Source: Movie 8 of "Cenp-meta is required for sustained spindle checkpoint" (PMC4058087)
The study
The authors film dividing neuroblasts in living third-instar Drosophila larval brains to test what Cenp-meta, a kinesin-like protein reported as the fly homolog of vertebrate CENP-E, does in mitosis and in the spindle assembly checkpoint, which delays anaphase when kinetochores are not correctly attached.

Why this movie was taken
To follow the checkpoint protein BubR1 in a cenp-metaΔ (null) mutant neuroblast; a wild-type cell was filmed for comparison. Left: GFP-Rod (green), a kinetochore marker; the authors score anaphase onset as the moment sister kinetochores begin to separate. Middle: RFP-BubR1 (red). Right: merge. Spinning disk confocal, 21°C; each frame is a maximum projection of seven planes 1 µm apart, every 20 s for about 8.3 min. No clock or scale bar is visible in the frames supplied.

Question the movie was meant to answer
Where is BubR1 during mitosis in a cell lacking Cenp-meta, and how does its signal change over time relative to Rod?

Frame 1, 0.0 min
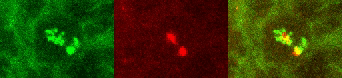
This larval brain neuroblast is in mitosis before anaphase, probably late prometaphase: most chromosomes appear to be assembled midway on the spindle while one, or a few clumped together, lies apart. Kinetochores, the protein assemblies on each centromere, capture spindle microtubules. Until attachment is correct they also generate the checkpoint signal. From other work, Rod, part of the RZZ complex, brings Mad1–Mad2 and dynein to kinetochores and is carried poleward along microtubules once they attach. BubR1 joins the complex that restrains the APC/C, the ubiquitin ligase whose activity triggers sister separation. Vertebrate CENP-E, a plus-end-directed motor, helps chromosomes congress and binds BubR1, so this null mutant tests whether BubR1 still reaches kinetochores without its fly homolog, and whether it leaves as it should.

BubR1 can reach kinetochores without Cenp-meta, because it is concentrated in two patches that largely overlap Rod. In the larger group BubR1 forms one core, while Rod extends beyond it along one axis. The wild-type cell filmed for comparison shows the same arrangement before anaphase, so much of the BubR1-poor Rod is probably on kinetochore microtubules rather than on separate kinetochores. The second patch is compact, with a short Rod extension, and holds over 40% of the kinetochore BubR1. It probably reflects failed congression of a small part of the chromosome set, although one frame cannot show its history.

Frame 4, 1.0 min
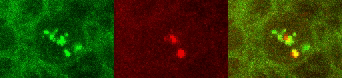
Rod is probably being carried off the isolated chromosome while BubR1 stays behind. Around the compact cluster, Rod first draws out into a continuous arc. By 1.0 min it has split into a smaller focus, with about a third less Rod but still bright BubR1, and a fainter, diffuse patch with no detectable BubR1. That sequence fits dynein stripping Rod from attached kinetochores along microtubules toward a pole, although the poles are unlabelled and a separate chromosome moving away could look similar. The patch lies beyond the larger group near one end of its long axis, where a pole would be expected.

In the larger group, Rod also thins and begins to resolve into two halves, while surrounding cytoplasmic Rod changes little, so bleaching alone is an unlikely cause. BubR1 remains as a single core between those halves but falls by almost 40%, against only about an eighth on the isolated focus. The main set is therefore losing BubR1 first, as chromosomes do once they attach. The lone chromosome has not joined it and no coordinated sister separation is visible, so the cell is probably still before anaphase.

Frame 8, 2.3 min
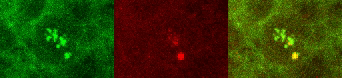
The checkpoint mark is becoming concentrated on one unaligned chromosome, or a few clumped together. BubR1 stays bright on the isolated focus but fades in the larger group to a weak, broken core. Since the start the group has lost more than half of its BubR1 and the focus only about a quarter, so bleaching cannot explain the difference. From other work, checkpoint proteins including BubR1 are displaced from kinetochores as chromosomes attach or biorient (PMC4169584), so most chromosomes here are probably attaching correctly. The focus has not moved closer to the group, consistent with failed congression.

Rod behaves differently, remaining plentiful on the larger group even as BubR1 drops there. Its puncta rearrange but stay in two halves, one on each side of the remaining BubR1. That is also how the wild-type cell looks before anaphase, and it fits bioriented chromosomes with Rod spread toward both poles. The BubR1-free Rod patch lingers to 1.7 min, turns diffuse and is nearly gone by 2.3 min. Dispersal favours a transient spindle or pole pool over a chromosome, though movement out of the imaged planes is possible. No coordinated sister separation is evident yet, so anaphase has probably not clearly begun.

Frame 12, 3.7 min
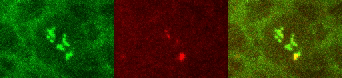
Sister kinetochores in the main set have probably begun to separate, although the isolated chromosome still carries a strong checkpoint mark. The two Rod halves draw apart by about a third between 2.3 and 3.7 min. The faint BubR1 left on the group, a single core at 2.0 min, resolves into two traces by about 2.7 to 3.0 min, one in each Rod cluster, and these also move apart. Because that BubR1 probably marks kinetochores themselves rather than Rod in transit, its division favours sister separation over more Rod streaming. The start is hesitant, since the gap barely widens after 3.3 min, and individual sister pairs cannot be traced, so chromosomes rearranging before anaphase is not fully excluded.

BubR1 stays bright on the isolated focus throughout. In wild-type and other cells, one unattached kinetochore can delay anaphase, so such a mark might be expected to hold the cell back. Localization alone does not prove signalling, however: in human cells the major kinetochore pool of BubR1 serves chromosome alignment and is not required for the checkpoint (PMC4963475).

Rod at the focus lengthens, then becomes bent by 3.7 min, with BubR1 confined mainly to one part. Rod may be streaming off again, or the kinetochore pair may be turning or stretching; a single forked frame cannot decide.

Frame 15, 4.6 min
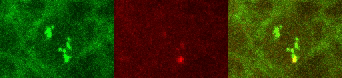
The cell is now in anaphase by the authors' criterion of separating kinetochores, even though one unaligned chromosome still carries strong BubR1. The two Rod clusters move steadily apart, the gap between their centres growing by about half since 3.7 min, and the faint BubR1 traces travel with them. The far cluster compacts as it recedes. The nearer one, already opened into two arms, stretches into a V or Y whose tip reaches the isolated focus between 4.3 and 4.6 min. Poleward-pulled sister kinetochores would move like this, and the steady movement makes the separation that began around 2.7 to 3.0 min the likely start of anaphase.

The isolated chromosome probably lay near one pole, and one sister set is catching up with it. Its BubR1 has fallen by about a quarter since 3.7 min but remains far above the traces on the separating sets. In the wild-type cell, BubR1 has faded almost to background by the time the two sets are clearly apart, so strong BubR1 on a chromosome at this stage is abnormal. It did not suffice to hold this cell back. The checkpoint signal may be weakened without Cenp-meta, or this BubR1 may be serving attachment rather than signalling. The bent Rod at the focus rounds up by 4.0 min, so that shape was not sustained streaming.

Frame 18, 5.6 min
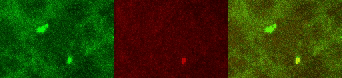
The cell continues through anaphase while the unaligned chromosome still carries BubR1 and Rod. The far Rod cluster recedes, and its distance from the focus grows by roughly a third, accelerating after 5.0 min. Most of this is the cluster's own movement, with a small outward shift of the focus, as expected if sisters move poleward or the spindle elongates. The cluster's last faint BubR1 is undetectable by 5.6 min, although Rod remains strong.

The V-shaped set near the focus behaves differently: both arms lose nearly all Rod between 4.6 and 5.0 min, leaving a faint patch that fades further. The focus does not grow or brighten, so merging alone is a poor explanation. Those kinetochores may have shed Rod abruptly or left the imaged planes. In the wild-type cell both separating sets keep Rod through anaphase, which favours movement out of the planes. Bleaching is unlikely, since the far cluster stays bright.

BubR1 at the focus holds roughly steady to 5.0 min, then starts to fall while its Rod does not: by 5.6 min it is down by more than a third from 4.6 min. The unaligned chromosome is therefore beginning to lose its checkpoint mark well after sister separation started.

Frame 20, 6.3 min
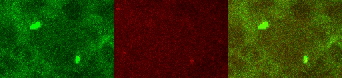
The isolated chromosome is losing its BubR1 while keeping Rod, after the rest of the set has separated. BubR1 at the focus continues the decline that began after 5.0 min, roughly halving every 30 to 40 s. By 6.3 min it is weak but still detectable, at about a fifth of its 5.0 min level, whereas Rod there stays bright. That is much too fast for the slow dimming of the surrounding RFP signal. From other work, the checkpoint depends on Cdk1 (PMC3969274), and in Drosophila cells B-type cyclins go on being degraded during anaphase (PMC6706241). BubR1 loss here is therefore probably a consequence of mitotic exit; late microtubule attachment could also explain it.

The focus, which had barely shifted before, now moves outward about as far as the opposite Rod cluster, and their separation grows by more than a quarter. Such two-sided movement fits spindle elongation in anaphase B, with the chromosome probably carried along near its pole, though poleward pulling could contribute. The line joining the two ends also begins to swing, by about 10°, so the spindle may be turning or the chromosome may be drawn sideways toward the pole. The V-shaped set's Rod does not return, so the two ends remain unequal.

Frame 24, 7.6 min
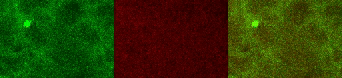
The isolated chromosome has lost its BubR1, and its Rod can no longer be seen about 20 to 40 s later. BubR1 leaves only a trace at 6.6 min, is at the limit of detection at 7.0 min and is gone by 7.3 min. Rod is still bright at 6.6 min, drops to a faint speck at 7.0 min and is not detectable by 7.6 min. Because BubR1 faded while Rod stayed bright, most of its loss was not simply the chromosome leaving the imaged planes. The disappearance of Rod is different: it may be shedding as mitotic kinase activity falls, but it is as abrupt as the earlier loss from the V-shaped set near this end. That end of the spindle has therefore more likely tilted out of view. The opposite cluster remains bright, which argues against bleaching.

Before this the two ends keep moving apart, their separation growing by about a fifth from 6.3 to 7.0 min, as in continued anaphase B. The line joining them swings by a further 8° or so, so this end is being displaced sideways as well as outward, which makes a tilt through depth plausible. The remaining cluster then slows and becomes more compact, probably as its sister kinetochores gather near the pole in late anaphase.

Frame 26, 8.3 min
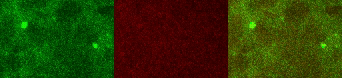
The two separated ends of the cell both carry Rod again, and neither has detectable BubR1, as expected late in anaphase once checkpoint complexes have come apart. A compact Rod focus appears opposite the persistent cluster at 8.0 min and is still there at 8.3 min. Its sudden return, already bright, fits kinetochores moving back into the imaged planes better than fresh Rod recruitment so late in mitosis. It also lies roughly where the isolated chromosome's earlier path would have taken it, so that chromosome probably never lost its Rod. The focus carries less than half as much Rod as the opposite cluster, closer to the lone chromosome's earlier amount than to a whole sister set. It is therefore most likely that chromosome, with at most part of the V-shaped set, although the two cannot be told apart.

The distance between the ends is about 15% greater at 8.0 min than when both were last visible at 7.0 min, and barely changes from 8.0 to 8.3 min, so elongation may be slowing. The line joining them has swung more than 30° since 5.6 min, again pointing to a spindle that turns as it elongates. Overall, BubR1 reached kinetochores without Cenp-meta, stayed strong on the unaligned chromosome into anaphase, then disappeared while Rod persisted.

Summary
Kinetochores recruit checkpoint proteins until microtubules hold them correctly. In this cenp-meta null neuroblast, both Rod and BubR1 reach kinetochores. Most chromosomes form one group with a BubR1 core between two Rod halves, as in the paper's wild-type cell before anaphase, but one or a few chromosomes stay apart near a pole. By 1.0 min, Rod near this isolated focus has partly separated from BubR1, probably by poleward streaming. By 2.3 min, the group has lost more than half of its BubR1 and the focus only about a quarter.

At about 2.7–3.0 min the group's remaining BubR1 divides in two with its Rod halves, so anaphase probably begins then, hesitantly; the halves clearly move apart by 4.6 min. The focus keeps strong BubR1 to about 5.0 min, then loses it progressively: about a fifth is left at 6.3 min and it is at or below detection from 7.0 min. Rod stays bright on the opposite set throughout. It disappears from the focus's end by about 7.3 min and reappears there by 8.0 min, probably because kinetochores left and re-entered the imaged planes as the spindle turned. Separation, probably anaphase B, may be slowing by 8.3 min.

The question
BubR1 sits on kinetochores without Cenp-meta. It starts on both groups with Rod (0.0 min), then becomes largely confined to the isolated focus (2.3 min), leaving faint traces on chromosomes still rich in Rod. These traces split and separate with the sister sets, while the focus stays bright for about 2 min after probable anaphase onset. Its BubR1 is weak by 6.3 min, while Rod is bright at both ends. Rod alone remains at 8.3 min.

The movie answers clearly that BubR1 can localize and falls before Rod. Loss before Rod is not itself abnormal: in the wild-type movie BubR1 also fades as sisters part while Rod stays. What differs is where and when, because no wild-type chromosome keeps strong BubR1 once the sets are apart. The movie answers only partly whether this BubR1 still signals, because sister pairs cannot be traced and APC/C activity is not reported. One cell per genotype cannot establish an altered BubR1 level.

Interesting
First, the unaligned chromosome keeps strong BubR1 for about 2 min after probable anaphase onset, then loses it with a half-time near 35 s. Its checkpoint signal may be too weak to block APC/C, it may have arisen too late, or this BubR1 may serve attachment rather than signalling. The second mutant movie also shows an off-plate BubR1 focus still present as the Rod sets begin to part. Moderate confidence; image Mad2 and Cyclin B together, and test whether colchicine still arrests mutant cells.

Second, Rod leaves the region of the isolated focus as an arc and a transient patch (0–1.0 min) while BubR1 stays. Its kinetochores may have partial, perhaps one-sided, attachments that support Rod transport without silencing BubR1. Low to moderate confidence; label microtubules and inhibit dynein.

Third, the V-shaped set loses Rod between 4.6 and 5.0 min while the opposite set stays bright. Sister sets may shed Rod unequally, but both wild-type sets keep Rod. The line between the two ends also swings by more than 30° from 5.6 to 8.3 min, so tilting out of the planes is more likely. Low confidence; use deeper stacks with a constitutive centromere marker such as Cid, and a cortical polarity marker.

